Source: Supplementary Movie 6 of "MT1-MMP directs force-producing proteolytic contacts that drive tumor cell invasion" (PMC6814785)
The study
The authors plate MDA-MB-231 human breast cancer cells on fibrillar type I collagen and study invadopodia, the actin-based, matrix-degrading contacts that these cells form along collagen fibers. They film the contacts and the fibers together and use drugs to test which cell machinery matters.

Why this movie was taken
It is one of a set of drug-addition movies. CK-666 inhibits the Arp2/3 complex, which nucleates branched actin filaments. The cells stably express Tks5-GFP (green), an invadopodia scaffolding protein; fluorescently labelled collagen (a layer about 5-10 µm thick) is magenta. There is a single merged panel. Filming starts in DMSO (vehicle) medium, and CK-666 (200 µM) is added 15 min after the start, so the same field is seen before and after the drug; the label at top right names the condition. Spinning-disk confocal, one image per min for 1 h; clock in h:min. Scale bar 10 µm.

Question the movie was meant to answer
Does inhibiting the Arp2/3 complex change the Tks5-GFP structures or the collagen network around them, and if so how and when?

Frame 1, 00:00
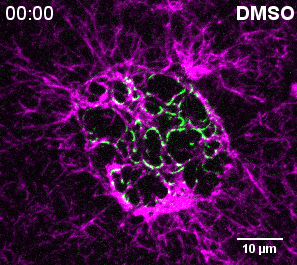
An MDA-MB-231 cell is remodelling the collagen layer beneath it through invadopodia, the contacts where it combines matrix proteolysis with actin assembly. Tks5 scaffolds these contacts. In other work it links membrane phosphoinositides to N-WASP and cortactin, which activate Arp2/3 to build branched actin, while the membrane-bound protease MT1-MMP is delivered there to cleave collagen. Actin polymerizing between membrane and fiber could also push the fiber aside.

The cell body and actin are unlabelled, but the cell's footprint, about 30 µm across, is probably the region where Tks5 is concentrated and the collagen mesh has been opened. Here Tks5 forms curved arcs and partial rings, rather than only dots, along the rims of openings up to about 8-10 µm wide. Collagen outside remains a fine mesh, whereas fibers between and around the openings are gathered into strands and dense bundles, some with radiating fibers that suggest tension. Remodelling is therefore well advanced before any drug. One frame cannot separate cutting from pushing, or show whether the openings are still growing.

The DMSO period will supply that baseline. If branched actin drives the arcs outward, CK-666 should stall them and perhaps let displaced fibers recoil; collagen already cut should not close up elastically.

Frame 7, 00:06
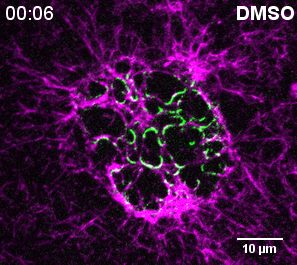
The cell is still enlarging openings in its collagen under vehicle, slowly and unevenly, which gives the baseline for the drug. Tks5 arcs in the middle of the footprint keep their identity for the full six minutes, and some move outward with the fibers they line. The arc at the upper left of the large central opening advances about 0.8 µm, mostly in the first three minutes. The arch between the two left-hand openings also advances about 0.9 µm, and the thick diagonal strand bounding the footprint on the right bows out by about 0.8 µm, so these rims move at roughly 0.15 µm/min. This fits fibers being pushed, probably by branched actin assembly, though proteolysis could be loosening them too. The equally bright arc at the lower end of the elongated opening stays put, so scaffold alone does not mean displacement; its fibers may be stiffer or its push balanced.

Tks5 also redistributes. It curls into a C in the small opening beside the elongated one and fades from the upper rim of the topmost opening. That rim stays open, so holding a gap apparently does not require continuous Tks5. Around 00:03-00:05 a tiny gap at the upper margin widens to about 3 µm with little Tks5 on its rim, so displacement of the surrounding mesh may contribute.

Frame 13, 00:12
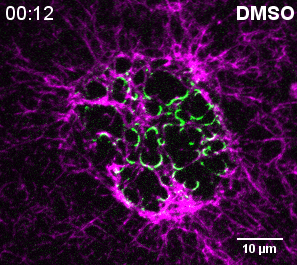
The cell keeps opening its collagen under vehicle, and Tks5 arcs now show local force more clearly. The arch between the two left-hand openings has moved about 1.5 µm since 00:00, carrying its fiber into the opening above, which shrinks while the one below grows; it slows to a stop by about 00:10. One opening growing at another's expense is hard to explain by proteolysis alone and supports pushing, probably powered by actin assembly. In the small opening beside the elongated one, the Tks5 C lengthens and shifts with its fiber by about 1 µm until it lies against the wall of the elongated opening, which itself hardly moves. Rims therefore advance in bouts and can stop under vehicle, perhaps where fibers meet stiffer neighbours.

Together the clearest openings now cover about 15% more area than at 00:00. The diagonal strand across the lower-left opening thins and shifts toward the dense border, but a part of it remains. A round gap about 2 µm wide forms beside the dense lower bundle. Nearby, a short Tks5 arc extends into a cup, and other arcs lengthen in the upper-right opening. The cell is therefore still building and extending these contacts just before CK-666.

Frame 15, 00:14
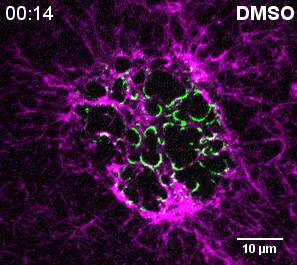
The cell is still reshaping its invadopodia in the last vehicle minutes, and Tks5 turns over faster than the collagen moves. In the upper-right opening, the short inner Tks5 arc lengthens up the side wall by 00:14 into an almost continuous cup about 6 µm across, while the outer arc beside it shortens. Tks5 also appears along the lower rim of the opening below the crowded right-hand contacts. Elsewhere it is lost: the cup beside the dense lower bundle drops back to its right-hand arc, and the small cup on the wall between the elongated and central openings flattens into short segments along that wall.

Most collagen rims barely shift, as expected at about 0.1 µm/min. Scaffold assembly and loss within one to two minutes, probably by local recruitment and release, is therefore normal here. After CK-666, loss of single arcs will mean little; a field-wide halt in arc growth or rim movement would be more telling.

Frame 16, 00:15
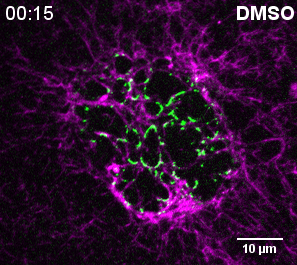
The cell's Tks5 scaffold changes abruptly across much of the footprint, by about as much as it turned over in six minutes of vehicle. Total contact length falls by roughly a quarter. The long cup in the upper-right opening shrinks to a short segment and scattered dots. The arc at the lower end of the central opening nearly disappears, the C in the small neighbouring opening breaks into pieces, and the crowded right-hand contacts become a cluster of spots. The loss is not uniform: Tks5 still caps both ends of the elongated opening, and it gains signal around the small gap by the dense bundle and on the topmost rim.

The total open area does not change, although the small right-hand opening narrows to a slit, perhaps because its walls relax as the contacts break up.

The label still reads DMSO, but addition is due at this minute, so very early Arp2/3 inhibition is possible but unproven. Collagen also dims by about a fifth and its fibers shift more than usual, so filming was probably interrupted, or focus moved, while the drug went in. A companion cell shows a similar jump when blebbistatin is added, but keeps its Tks5 rings. Whether arcs rebuild here will help separate these explanations.

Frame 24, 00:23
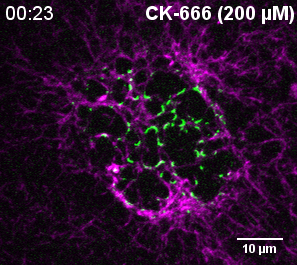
With Arp2/3 inhibited, the cell keeps Tks5 on its collagen rims but no longer sustains long arcs. At 00:16 the lower U of the elongated opening is still continuous; by 00:18-00:19 it is splitting, and by 00:23 only a bright right-hand segment and a faint left one remain. The C's in neighbouring small openings shorten, the diagonal arc by the upper-right opening breaks into pieces, and the cup lost at 00:15 does not rebuild. The cap of the elongated opening and the branched contact beside the central opening persist, so Tks5 retention apparently tolerates the drug better than arc extension does, perhaps through membrane or adhesion links.

Collagen gives a partial mechanical answer. The thick diagonal strand on the right, bowed outward under vehicle, straightens and pulls back about 0.6 µm by 00:19, as a stretched fiber would when the push behind it weakens; it then recovers about half of that by 00:23. Most other rims stay where they were, and the summed area of the openings stops growing. Stalled growth fits loss of branched-actin pushing, while the lack of wider recoil suggests that cut, bundled or still-anchored collagen holds its shape. Because some rims had already stopped under vehicle and only eight minutes have passed, the arrest remains provisional.

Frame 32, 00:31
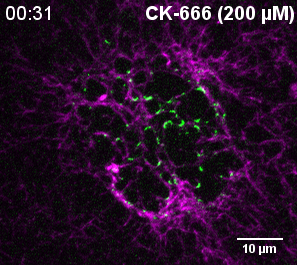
The cell is now losing Tks5 contacts that had outlasted the first minutes of Arp2/3 inhibition. Total contact length is down to about a third of its last vehicle value, and no arc longer than about 3 µm is left. The arch capping the elongated opening holds to about 00:24, flattens by 00:26, and is a short, faint fragment by 00:31. The lower U shrinks to a spot, and the right-hand cluster fades to a few dots.

Loss is still selective: a compact C brightens at the upper-left corner of the central opening from about 00:26, and the branched contact beside it simplifies but stays bright. Bleaching alone cannot explain that; an untreated companion cell loses only about 5% of its contact length over the same minutes. Short curved contacts can apparently still form or concentrate scaffold, perhaps using residual Arp2/3 activity or membrane and adhesion links.

The openings together have not gained area since 00:14, which strengthens the case for a net arrest, but individual rims are not frozen. The thick diagonal strand on the right, straight at 00:19, bows outward again by about 1 µm, and the outer wall of the lower right opening creeps outward. Residual pushing, continued proteolysis or tension from the surrounding mesh could do this. The thin partition beside the upper-right opening straightens as its Tks5 arc fades, perhaps local relaxation.

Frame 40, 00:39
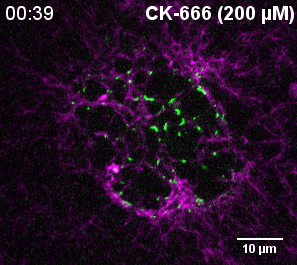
The cell under CK-666 still recruits Tks5 to collagen, but mostly as short bars and dots instead of the extending arcs of the vehicle period. The cap of the elongated opening regains signal by 00:33-00:34 and then contracts into a thick segment, while the C at the corner of the central opening straightens into a short bar by 00:35. These two contacts draw closer together, perhaps because the collagen between them relaxes or Tks5 redistributes along the rim. Recruitment therefore appears separable from arc assembly.

In the lower right opening, the small cup fades by about 00:34 and a neighbouring spot nearly disappears by 00:39, yet Tks5 strengthens at the lower rim.

One collagen wall now clearly moves the wrong way for an expanding opening. The strand along the lower rim of the central opening, kinked until about 00:31, smooths out and shifts about 1.4 µm into that opening by 00:39, with a small Tks5 bar appearing on it. This looks like elastic relaxation of a fiber no longer held outward, although a push from the lower right opening on its other side, which is now about 15% larger than at 00:14, could contribute. Total open area is still unchanged 24 minutes after addition, so gains and losses between neighbouring openings roughly cancel.

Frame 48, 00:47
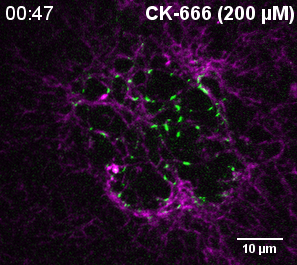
The cell still holds and redistributes Tks5 32 minutes into Arp2/3 inhibition, but it does not rebuild the long arcs seen under vehicle. The central contacts stay near their places as short bars: the remnant that capped the elongated opening shrinks, while the bar beside it persists. On the relaxed strand beneath the central opening a spot lengthens into a straight bar about 1.5-2 µm long, and new spots appear on the lower rims. Scaffold turnover therefore continues without obvious arc growth, probably because too little branched actin is available.

Most openings barely change in size and the relaxed strand stays at its new position, but collagen is not wholly static. The thick diagonal strand on the right bows out by a further 0.4 µm or so. By 00:47 a gap about 4 µm wide is evident beside its upper end, with a Tks5 hook along its inner edge. Residual pushing, proteolysis or tension could separate these fibers. Some thin strands near the central contacts fade while others become clearer, which a small focus shift could explain.

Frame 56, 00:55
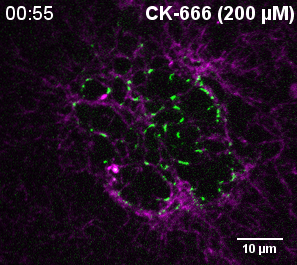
The cell is gathering more Tks5 along its collagen rims 40 minutes into CK-666, but as chains of short pieces. Along the inner side of the thick diagonal strand, Tks5 builds from about 00:50 into a broken arc roughly 8 µm long, and segments trace more of the small opening at the upper left. One central bar curves into a short arc from 00:52, the bar below lengthens to about 2-2.5 µm, and a new bar appears near it around 00:51. Limited arc extension therefore continues, perhaps through formin-built actin, membrane links or residual Arp2/3 activity; in vitro, CK-666 spares branching by Arp2/3 complexes that contain the ArpC1B subunit (PMC11316031).

The wall under this chain has moved outward by about 1.7 µm since its retreat ended at 00:19, but at only about 0.05 µm/min, and most of that happened before the chain filled in. It gains little as Tks5 accumulates, and the openings as a whole do not grow, so scaffold recruitment alone apparently does not drive expansion. The gap beside the strand loses its Tks5 hook and its clear outer wall. That fiber may have collapsed against the strand, been cut, or left focus.

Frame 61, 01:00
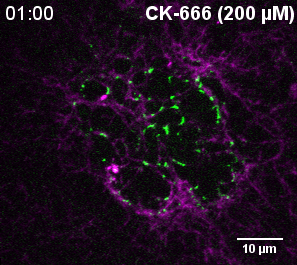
The cell ends the hour, 45 minutes into CK-666, still exchanging Tks5 between short contacts while its openings, taken together, keep their size. In the centre, one isolated bar shrinks to a faint dot and another to a small spot, while two neighbours grow: one curves into an arc about 1.5-2 µm long and the other gains a side branch. The curved contact beside them lengthens until about 00:59, then breaks up. Tks5 along the diagonal strand partly fuses into a segment about 3 µm long, but that wall no longer advances. The arch between the left-hand openings still carries Tks5 and lies within about 0.2 µm of where it stopped under vehicle, so displaced collagen can keep its place without further pushing.

Overall, Arp2/3 inhibition shortened and fragmented the arcs over minutes and stopped net expansion, while a few walls relaxed inward or crept outward. This supports branched actin supplying most of the push, with earlier remodelling mostly lasting. In an untreated companion cell arcs persist and openings keep enlarging for the whole hour, so arrest is not the usual course. Still, this is one cell without washout, some of its rims had stopped before the drug, and nothing here shows whether proteolysis continued.

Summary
This MDA-MB-231 cell remodels collagen through invadopodia, where Tks5 scaffolds contacts that, from other work, combine MT1-MMP proteolysis with Arp2/3-built branched actin. By 00:00 its footprint already contained openings bordered by Tks5 arcs and gathered collagen. Under vehicle (00:00-00:14), arcs lengthened and turned over within minutes, some rims moved outward by 1-1.5 µm at roughly 0.1-0.2 µm/min, and the openings together gained about 16% in area, although individual rims could stop on their own. At 00:15, around drug addition, several arcs abruptly broke up. Under CK-666, total Tks5 contact length fell to about a third by 00:31 and no long arcs remained; by 00:39-00:47 Tks5 was mostly in short bars and dots. From 00:50 it formed chains and limited new arcs. Total open area did not grow again. Recoil was local: the thick right-hand strand pulled back about 0.6 µm by 00:19, and the lower rim of the central opening moved about 1.4 µm inward between 00:31 and 00:39. The results fit branched actin supplying most of the push and arc continuity, while Tks5 retention partly depends on something else.

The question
Largely yes. For Tks5, continuous arcs and cups at 00:14 become broken arcs by 00:23 and short bars and dots by 00:31-00:47, with limited recovery by 01:00. Contacts remain on the rims, so CK-666 changes their shape and extension more than their presence. An untreated companion cell lost only about 5% of its contact length between 00:14 and 00:31, so bleaching is not the main cause. For collagen, net expansion of the openings stops at about 00:15 and the network neither closes nor broadly recoils, whereas openings in the untreated cell keep enlarging to 01:00. Single rims vary: two relax inward, while the right-hand strand later bows out again and the lower right opening gains about 15% by 00:39. Exact onset is uncertain, because breakup began at 00:15, still labelled DMSO, together with a jump in collagen brightness that probably marks an interruption or focus change. A similar jump when blebbistatin was added left another cell's rings intact. One cell without washout cannot prove Arp2/3 specificity.

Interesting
First, neighbouring openings seem mechanically coupled: by about 00:10 the Tks5 arch between the two left-hand openings had carried its fiber some 1.5 µm into one of them, so one grew as the other shrank. It then stayed there to 01:00 under CK-666. Contacts may compete by pushing on shared walls, and displaced walls can become fixed. Moderate confidence; cutting single contacts or walls with a laser while tracking fibers, with and without a protease inhibitor, would test this.

Second, Tks5 re-forms chains and short arcs late under CK-666, along the right-hand strand from 00:50. Formins, membrane phosphoinositides or residual Arp2/3 could support it; in vitro, CK-666 does not block branching by ArpC1B-containing complexes (PMC11316031). I am confident of the recruitment, not the cause; adding a formin inhibitor, the related inhibitor CK-869, or a Tks5 PX-domain mutant would separate these.

Third, some collagen still moves outward under CK-666: the right-hand strand advances about 1.7 µm between 00:19 and 00:51, at about 0.05 µm/min. Residual pushing, proteolysis that frees a tensed wall, or pulling by the outside mesh could each do it. I am confident of the movement, not the cause; adding a protease or myosin inhibitor together with CK-666 would distinguish them.

